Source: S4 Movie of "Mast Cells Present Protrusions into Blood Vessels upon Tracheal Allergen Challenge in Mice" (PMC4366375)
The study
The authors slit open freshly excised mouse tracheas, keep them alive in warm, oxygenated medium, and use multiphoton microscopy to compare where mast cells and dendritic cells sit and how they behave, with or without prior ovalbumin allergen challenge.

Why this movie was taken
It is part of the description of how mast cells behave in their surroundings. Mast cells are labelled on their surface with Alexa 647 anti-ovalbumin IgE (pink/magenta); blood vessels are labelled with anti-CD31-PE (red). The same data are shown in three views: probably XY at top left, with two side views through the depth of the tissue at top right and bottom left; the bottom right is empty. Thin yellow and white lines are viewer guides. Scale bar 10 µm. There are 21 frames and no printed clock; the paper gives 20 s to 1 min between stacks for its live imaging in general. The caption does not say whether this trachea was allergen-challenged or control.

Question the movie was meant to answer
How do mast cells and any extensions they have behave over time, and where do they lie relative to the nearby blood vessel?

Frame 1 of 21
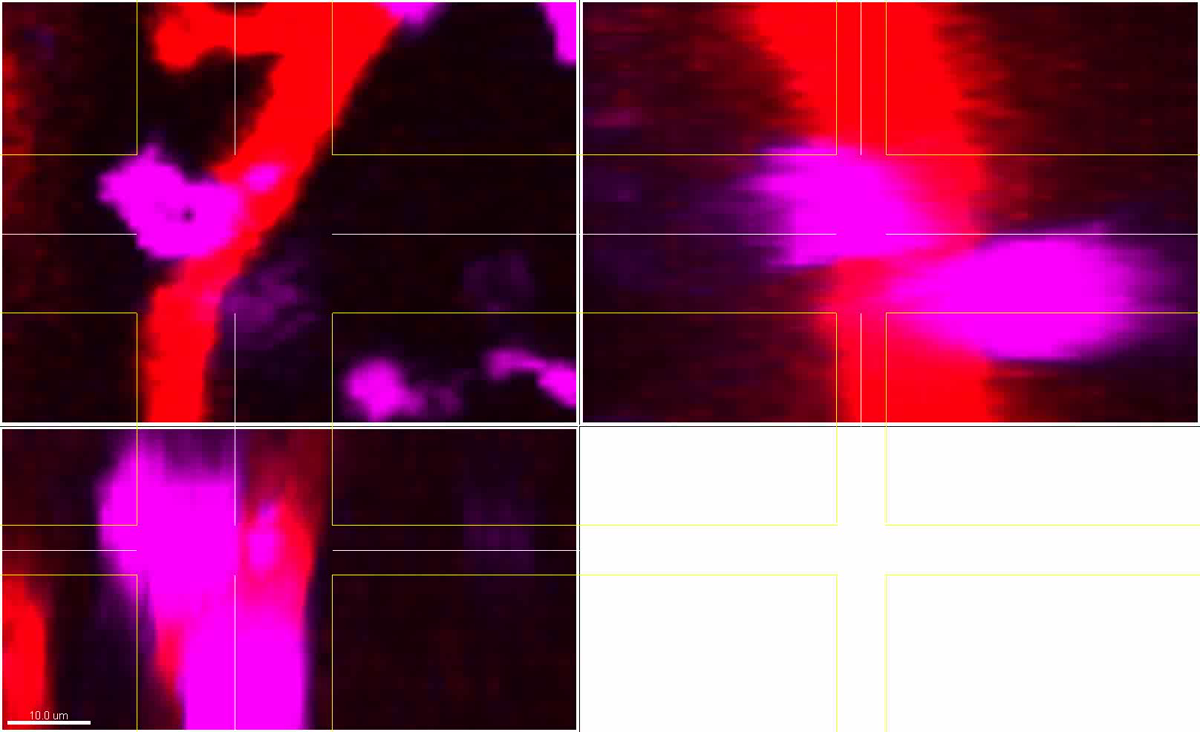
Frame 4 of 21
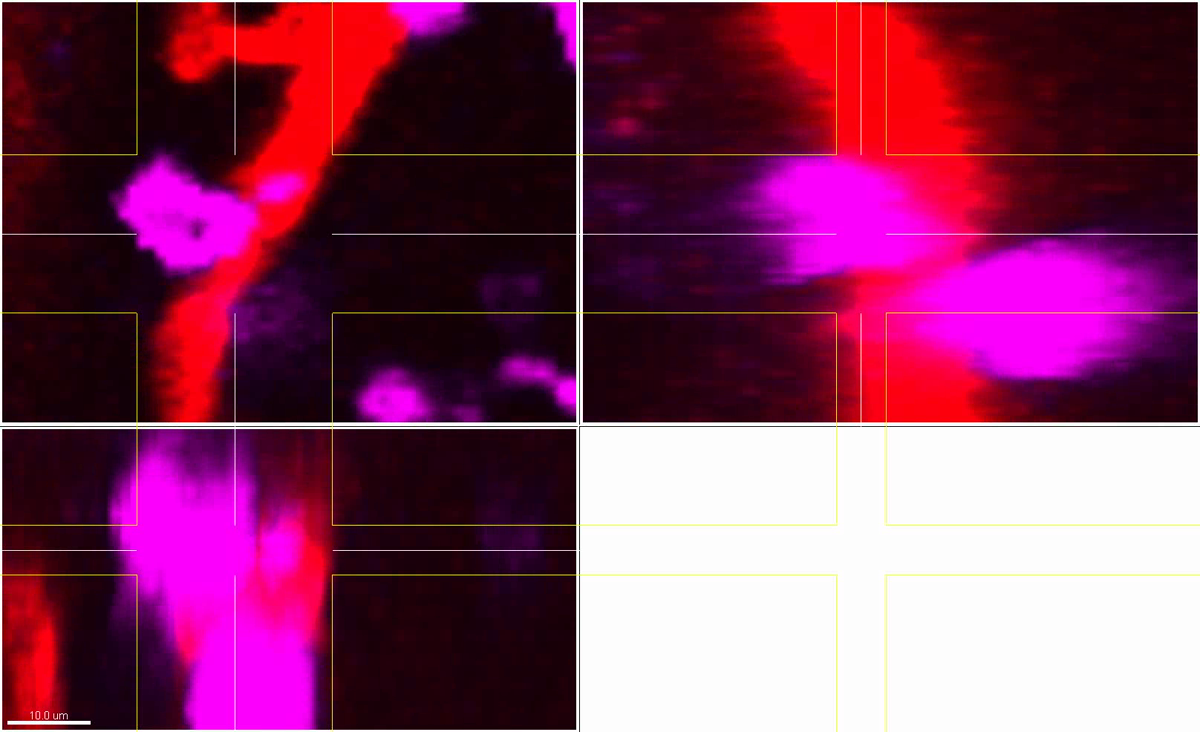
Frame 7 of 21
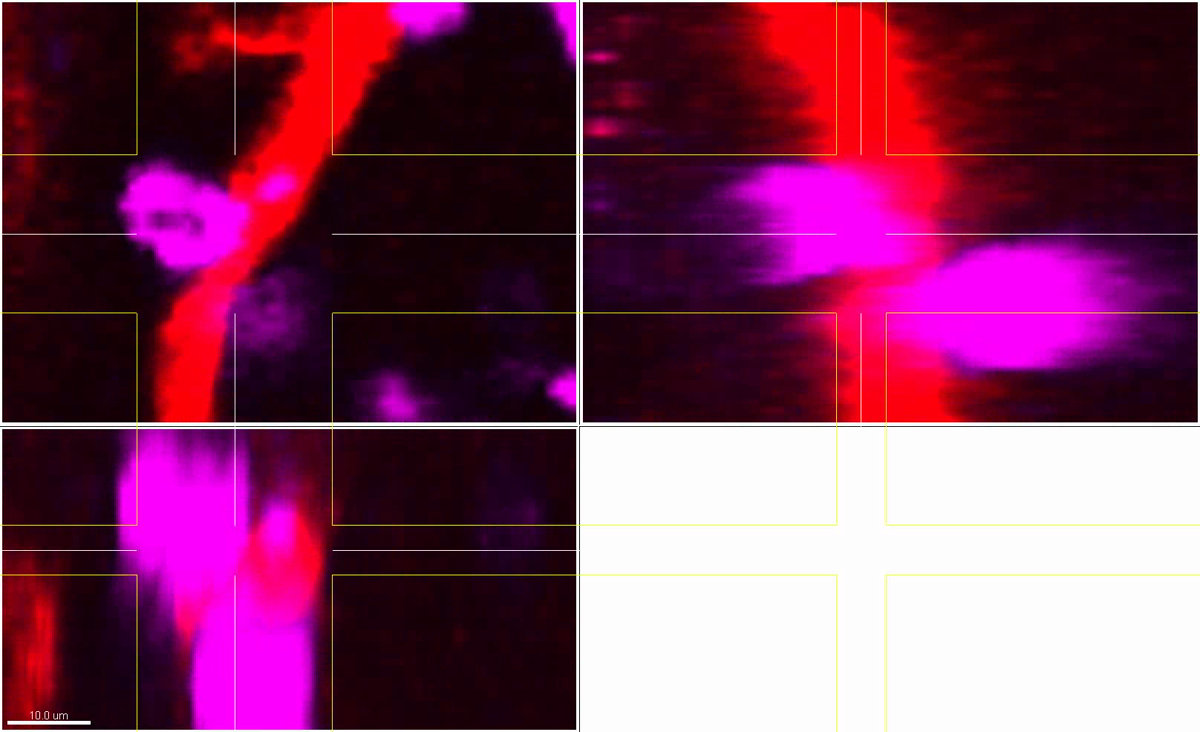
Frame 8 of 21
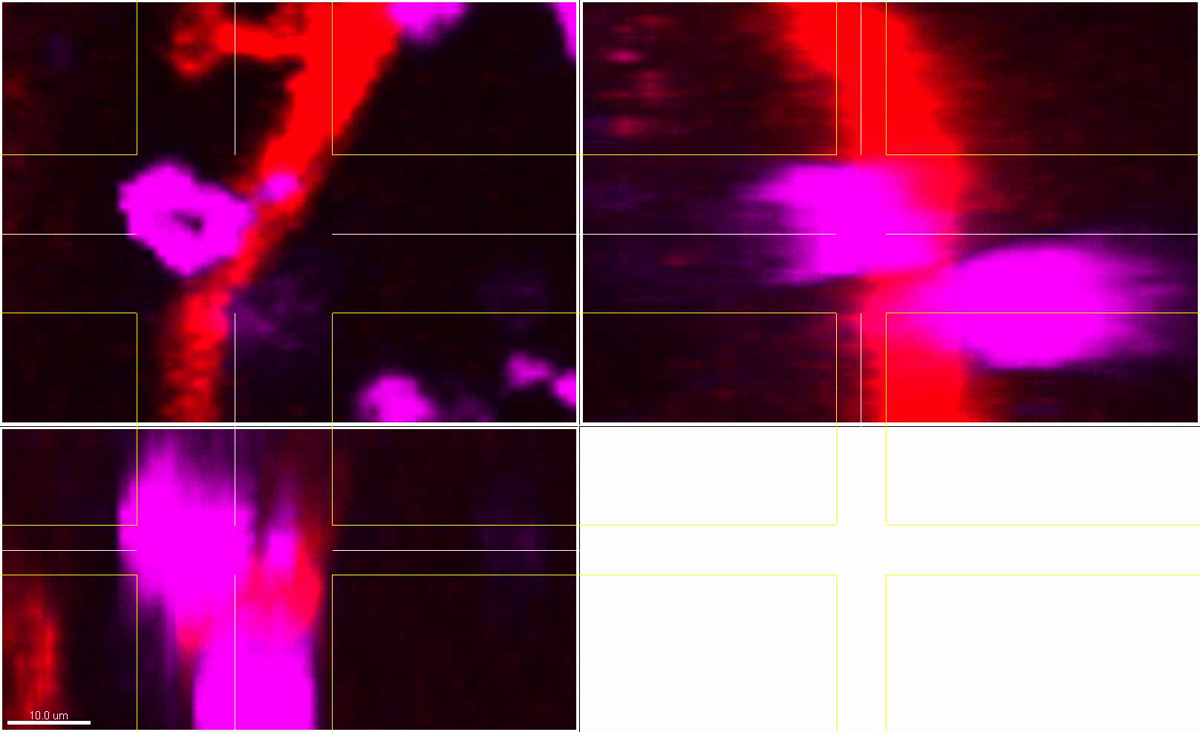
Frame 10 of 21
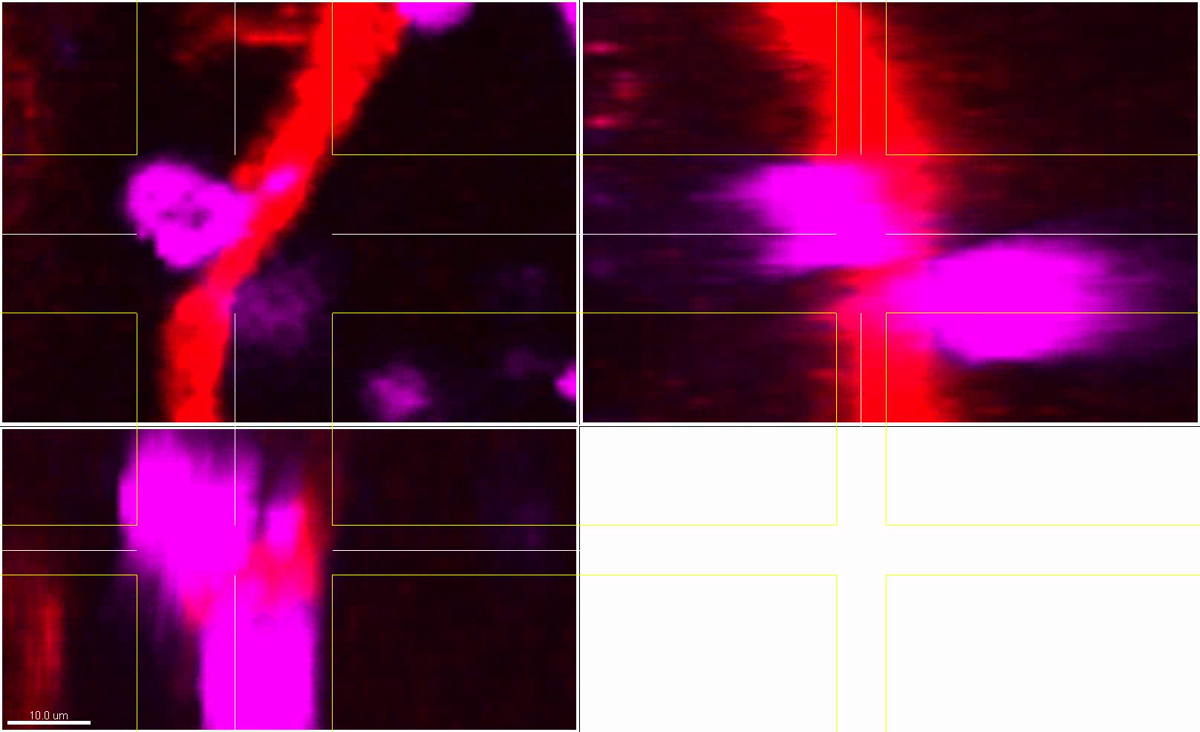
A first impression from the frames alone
A short IgE-bearing process with a thicker tip stays on the vessel throughout the movie. Frames: an IgE-positive tip, with the whole process about 5 µm long, stays over the same stretch of endothelium from first to last frame. A narrow bridge to the body is clearest in frames 11-14 and 20-21, and the side view shows a dark gap between tip and body with CD31 beside and beneath the tip. Established: in other tissues perivascular mast cells have been reported to reach into vessels and take up circulating IgE. Inference: a long-lived process suits an adhesive foot or an IgE-sampling structure in the airway better than a transient probe. Depth blur leaves wall contact, indentation and luminal entry all open.

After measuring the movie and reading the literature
Lasting mast cell protrusion onto a blood vessel
One mast cell in a mouse windpipe keeps a short, knob-ended arm over the same stretch of a small blood vessel in all 21 frames, probably about 20 minutes, and this is the very example the source paper prints and describes.

The tests that would decide function cannot be run here: single slices through the wall, a luminal tracer, a basement membrane label, or intravascular IgE. What follows concerns one process on one cell.

A mast cell beside a small tracheal vessel carries a short arm with a thicker end lying over the CD31-labelled wall. The first reader saw this correctly. The tip is present in 21 of 21 frames, about 5-6.7 by 3-3.5 µm, 11.4 +/- 0.45 µm from the body centre and 5.1 +/- 0.4 µm from the vessel's far edge, although the field drifts. A dim labelled neck joins it to the body in all 21 frames, which makes a separate fragment unlikely. CD31 fades threefold while the tip keeps its brightness, so it is not bleed-through. The arm is not perfectly fixed: it ends about 1.7 µm shorter than its longest, which body shape or z drift could explain.

S4 has no clock. S1 shows the same pair of mast cells at the same vessel fork, its clock runs to 20 minutes and its CD31 fades at a similar rate. I infer that S4 is a crop of that recording: OVA-challenged, about one frame per minute. S1 is then no independent repeat; 0 of 3 other movies give one.

The relation to the wall is unresolved. The guides are about 19, 24 and 6 µm apart, which Fig 4E describes as a rendered volume, so the dark gap and the CD31 'beside and beneath' are probably projected. Saturation hides CD31 within the tip.

The functional reading goes further than the data. IgE was applied by bathing the excised trachea, so a labelled tip does not speak to uptake from blood. As a control, one mast cell at the right edge has a similar arm in 17 of 21 frames with CD31 at background. It is dimmer, cut by the panel edge, and its neck fades, so it argues against a vessel-only shape without proving equal stability. Stability fits adhesion, sampling or a sessile cell; skin mast cells are also sessile and integrins hold them along arterioles.

This is the paper's own showcase. Fig 4E marks this tip, Fig 4D shows it in context, Fig 4F counts such probes, and the text calls the projections 'less dynamic (see S4 Movie)' and within or near the lumen. Only the measured persistence on this cell is added.

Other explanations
1. Separate IgE-positive fragment or second cell (about 10%). For: neck only one or two native pixels wide if the stated 0.653 µm pixel applies. Against: labelled bridge in 21 of 21 frames, joint drift. 2. Process passes over or under the vessel without touching it (about 25%, compatible with the main reading). For: thick projections; in later side views CD31 lies beside and below, not above, the tip. Against: Fig 4E shows tip and CD31 together at 3 levels, though axial blur could do that. 3. True luminal entry (about 20%). For: authors say 'within or extremely close to the lumen'. Against: no luminal tracer; unresolvable here. 4. Ordinary irregular mast cell outline that happens to cross a vessel (about 35%, overlaps the main reading). For: off-vessel arm in 17 of 21 frames. Against: that arm is dimmer and its neck fades; Fig 4F reports about twofold more vessel probes after OVA. 5. Colour bleed-through or display artefact (under 3%). Against: tip brightness holds while CD31 fades threefold.

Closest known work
Nearest paper opened: PMC4366375 (source): same cell, same tip, same low dynamics, same IgE-loading idea; left as new is only the frame-by-frame measurement of persistence on this one cell. Cheng et al. 2013 Immunity, skin mast cells probing vessels to capture IgE: known here only through the source text and a citation in PMC9672103; not found in search, not opened. PMC10232366 (opened, passages): beta1 integrin and talin keep skin mast cells aligned on arterioles; whole-cell alignment, not a single process. PMC9672103 (opened, passages): perivascular mast cells and neutrophil exit; no matching process in the passages read. PMC9564058 (opened, passages): skin mast cells sessile in videos up to 60 min; no vessel process in the passages read. PMC6548814 (opened, passages): nothing matching.

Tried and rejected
CD31 'notch' as indentation or entry: rejected, R minus B is forced to zero where magenta saturates. Side-view gap as single-slice separation: rejected, guides about 19 µm apart. Native pixel size by periodicity: no clear peak. Vessel narrowing: not pursued, CD31 bleaches. Independent repeat in S1: same field, too coarse. Lower-right cell as a drift reference: area falls from 2999 to 1063 px, so not used quantitatively. Off-vessel arm as an equal-stability control: only partial, 17 of 21 frames with a fading neck.

